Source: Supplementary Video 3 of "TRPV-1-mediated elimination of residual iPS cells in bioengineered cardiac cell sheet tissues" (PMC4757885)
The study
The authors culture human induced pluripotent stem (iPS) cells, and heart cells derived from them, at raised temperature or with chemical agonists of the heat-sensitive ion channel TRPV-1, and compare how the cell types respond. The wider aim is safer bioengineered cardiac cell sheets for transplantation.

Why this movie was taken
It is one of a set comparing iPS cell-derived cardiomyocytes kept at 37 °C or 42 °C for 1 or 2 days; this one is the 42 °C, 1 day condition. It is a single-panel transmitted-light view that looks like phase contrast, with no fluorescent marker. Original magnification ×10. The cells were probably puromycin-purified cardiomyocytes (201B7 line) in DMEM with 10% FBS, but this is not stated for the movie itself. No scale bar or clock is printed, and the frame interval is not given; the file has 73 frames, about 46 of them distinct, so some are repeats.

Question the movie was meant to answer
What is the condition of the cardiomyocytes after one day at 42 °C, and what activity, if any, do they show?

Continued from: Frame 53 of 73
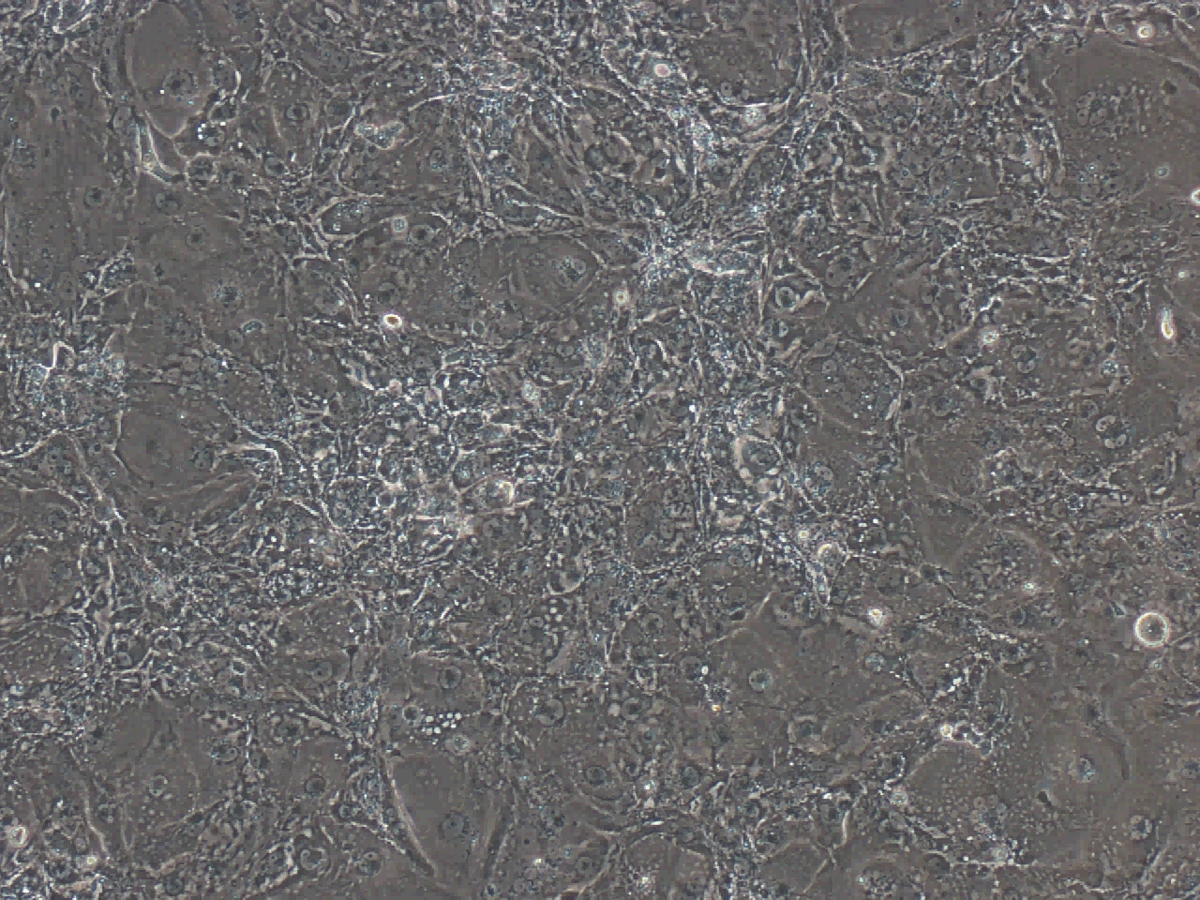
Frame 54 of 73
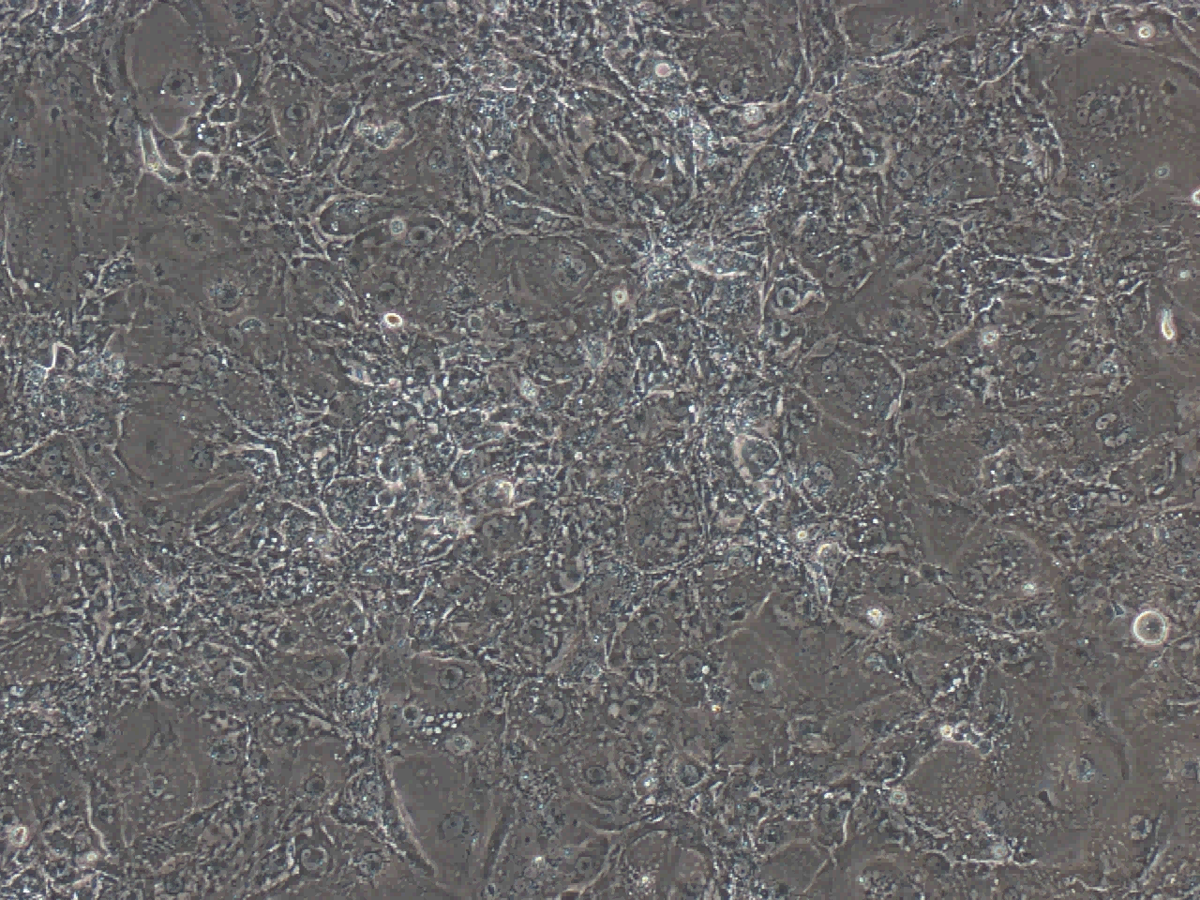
The whole layer contracts for the third time, reaching peak displacement within one step of the faint onset at frame 53. The pointed margin at the upper left is drawn inward, the granular cell farther down shifts with the borders around it, and the dense tract just below the small refractile cell is pulled along and its ring of borders distorted. These are parts of one field-wide event: flat patches shorten and the tracts between them are stretched, in every region.

The displacement map matches the second beat almost exactly in direction and size. Such reproducibility means that the same cells fire and bear on the same attachments each time, and that force is not visibly fading over three beats. Coupling through gap junctions is the likely reason for the common timing.

The round outline now clear beside the central pair does not belong to the lower granular body. It is probably a nucleus of the flat cell underneath, uncovered as the body slid away. The layer remains attached, with no new rounding.

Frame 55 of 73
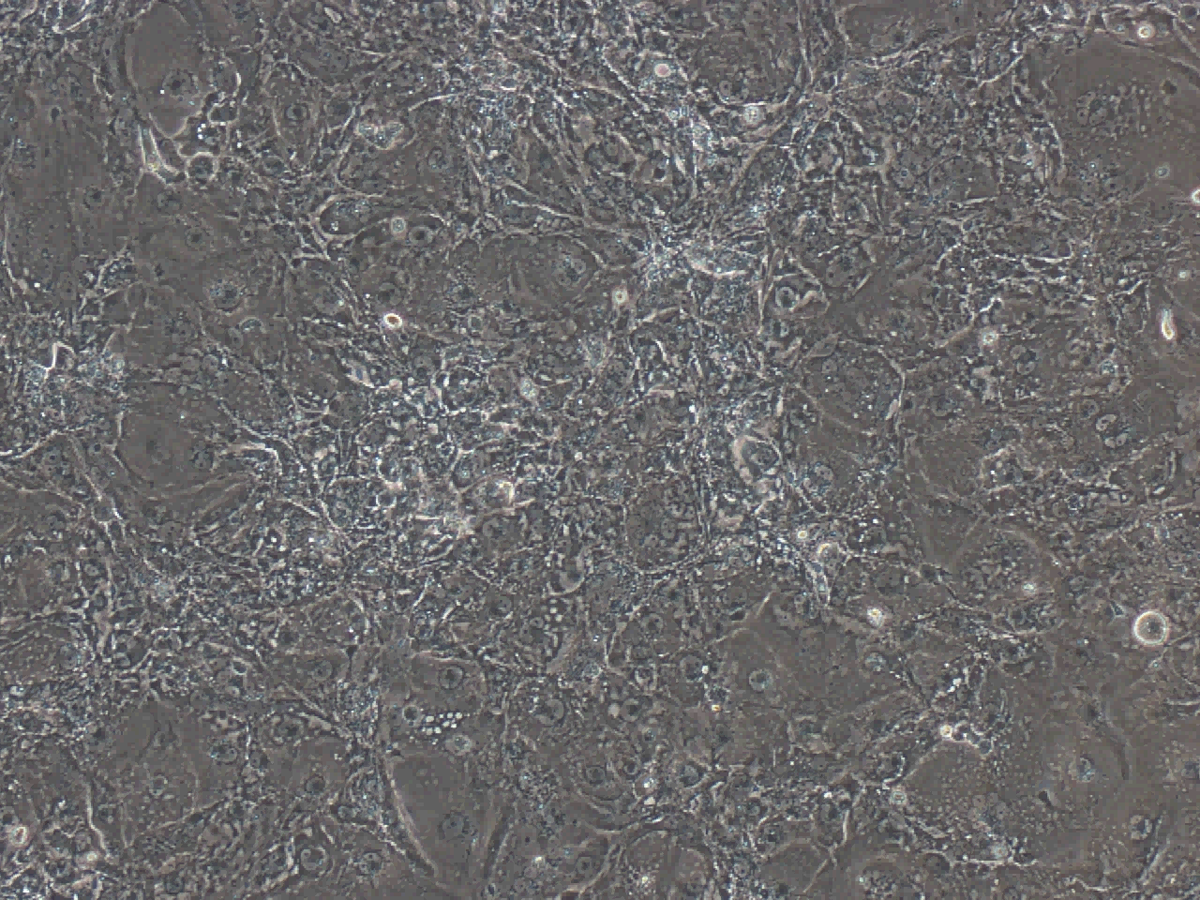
The layer is still contracted but is starting to let go. About four-fifths of the peak displacement remains at this step, the same fraction as one step after the peak of the second beat. The pointed margin at the upper left is still drawn inward, though it has begun to move back, and the dense tract below the small refractile cell is also beginning to return.

Release is again slightly uneven: upper and right-hand parts have recovered about a quarter to a third, and the lower left has recovered least. Seeing this order twice makes it less likely to be noise. Regional differences in calcium removal, in stiffness, or in the time of excitation could all cause it, and the frames are too widely spaced to choose between them.

The central pair, the border between them and the small refractile cells move little, as in the earlier beats, because little net strain falls there. The layer holds together under load, with no border opening and no new rounding.

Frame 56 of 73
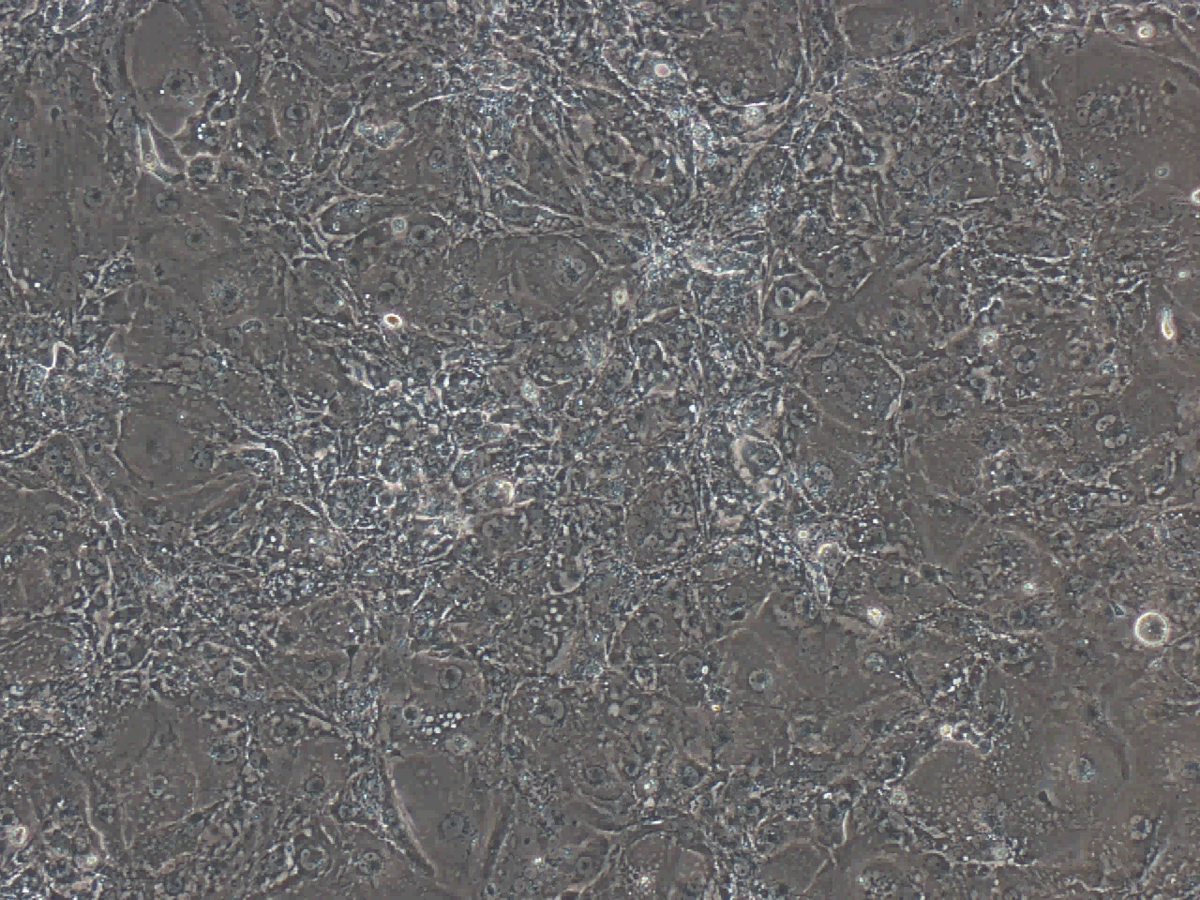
The whole layer relaxes rapidly over this step, and about two-thirds of the third contraction has now been recovered. The pointed margin at the upper left reopens, the granular cell farther down moves back outward, and the stretched dense tracts shorten again, all together. The uneven release of the previous step has largely evened out.

The course matches the second beat closely: peak, four-fifths left after one step, a third left after two. Such constancy suits repeated calcium transients of similar size and clearance, with titin, adhesions and stretched neighbours supplying the recoil. It gives no hint of beat-to-beat alternation or of relaxation that is failing after the heat, though three beats are few.

The small refractile cell, the central pair and some nuclei stay nearly fixed, as expected at points of balanced pull. The synchrony across the field means that the upper-left margin is only the easiest place to see a layer-wide beat. The layer stays attached, with no new rounding.

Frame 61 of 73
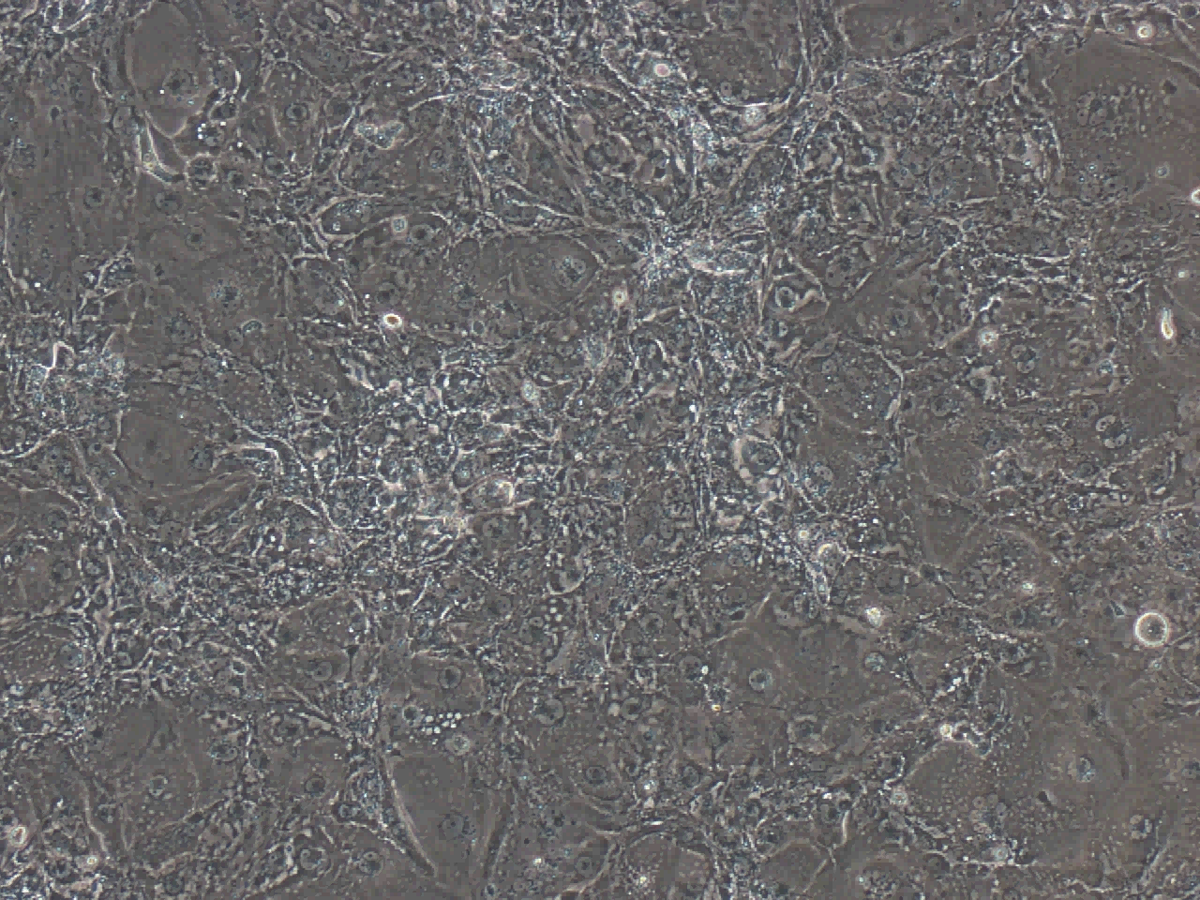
The cardiomyocytes finish relaxing from their third beat and return to rest; no new contraction starts here. About a third of the displacement remained at frame 56, a fifth remains at frames 59–60, and by frame 61 the layer is back close to its resting position. At that last step the compressed image is refreshed, so the bright sides of the pointed margin at the upper left look thinner and crisper, but the margin has moved outward, opposite to contraction.

The layer has now contracted and recovered three times, with peaks about 25 frames apart. A fairly steady rhythm with full recovery fits spontaneous pacemaker activity spreading through a coupled layer, and argues against contracture, arrest or loss of adhesion after a day at 42 °C. Without the frame interval this cannot be turned into beats per minute.

The nucleus-like outline beside the central pair lies fully clear of the lower granular body, which has continued its slow one-way drift. The layer remains attached, with no new rounding.

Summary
A continuous layer of probable iPS-derived cardiomyocytes beats in synchrony after a day at 42 °C. Broad flat cells lie among dense, overlapping tracts. In cardiomyocytes generally, an action potential admits calcium, stores release more, and myosin shortens the myofibrils. Calcium removal and elastic titin and adhesions then restore length, while gap junctions spread excitation.

Here the whole field contracts three times. Beats appear at frame 4, at frame 30 after a faint onset at 29, and at frame 54 after a faint onset at 53, so they are about 25 frames apart. Each rises almost fully within one step, in every region, and about two-thirds to three-quarters is recovered two to three steps after the first full frame. The last part returns slowly. The pattern of movement is nearly identical from beat to beat. Between beats the layer is still; the changes at frames 16, 46 and 61 are image refreshes as the last relaxation completes. No wave can be resolved, because the regions start within the same frame step.

A granular body in the central tract drifts one way throughout, uncovering a nucleus-like outline beneath. It ignores the beat and is probably loose.

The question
The movie answers it well for this field. The cardiomyocytes are attached, keep their borders and nuclei, and beat spontaneously, synchronously and fairly regularly, with near-complete relaxation and no contracture, peeling or new rounding. The contracting cells are therefore alive and excitable, and probably electrically coupled, although voltage and calcium are not reported. In other iPS-derived sheets, spontaneous excitation likewise spreads over the sheet and produces near-synchronous motion (PMC7511828). Cells lost before filming cannot be counted, and no beat rate can be given without a frame interval. The companion movies at 37 °C also show repeated field-wide beats, so heat has not abolished this activity. One field per condition cannot measure a subtle effect, and nothing here reports TRPV-1.

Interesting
First, the beat interval is longer in the heated cultures: about 25 frames here and after two days at 42 °C, against about 18 and 16 frames after one and two days at 37 °C. Warmer iPS-derived cardiomyocytes usually beat faster over the ordinary range (PMC10098744), so this could be a lasting effect of heat on pacemaking, a different temperature during filming, or chance. It also assumes equal frame intervals. Confidence is moderate for the pattern and low for the cause. Timed recordings of many fields at a controlled temperature would test it.

Second, flat cells and thin-bordered patches draw inward while the dense tracts between them are stretched. The tracts may hold weaker or non-muscle cells, or may contract but be overpowered by their neighbours. Confidence is good for the movement and low for the cell types. Calcium imaging followed by troponin T and vimentin staining of the same field would separate these.

Third, the granular body and several small refractile bodies drift slowly the same way while the layer returns to place after each beat. They are probably dead cells or debris carried by medium flow. I am fairly confident that they are loose, and less sure that they are dead. A viability dye and gentle washing would test this, with counts matched to 37 °C to show whether heat adds to them.

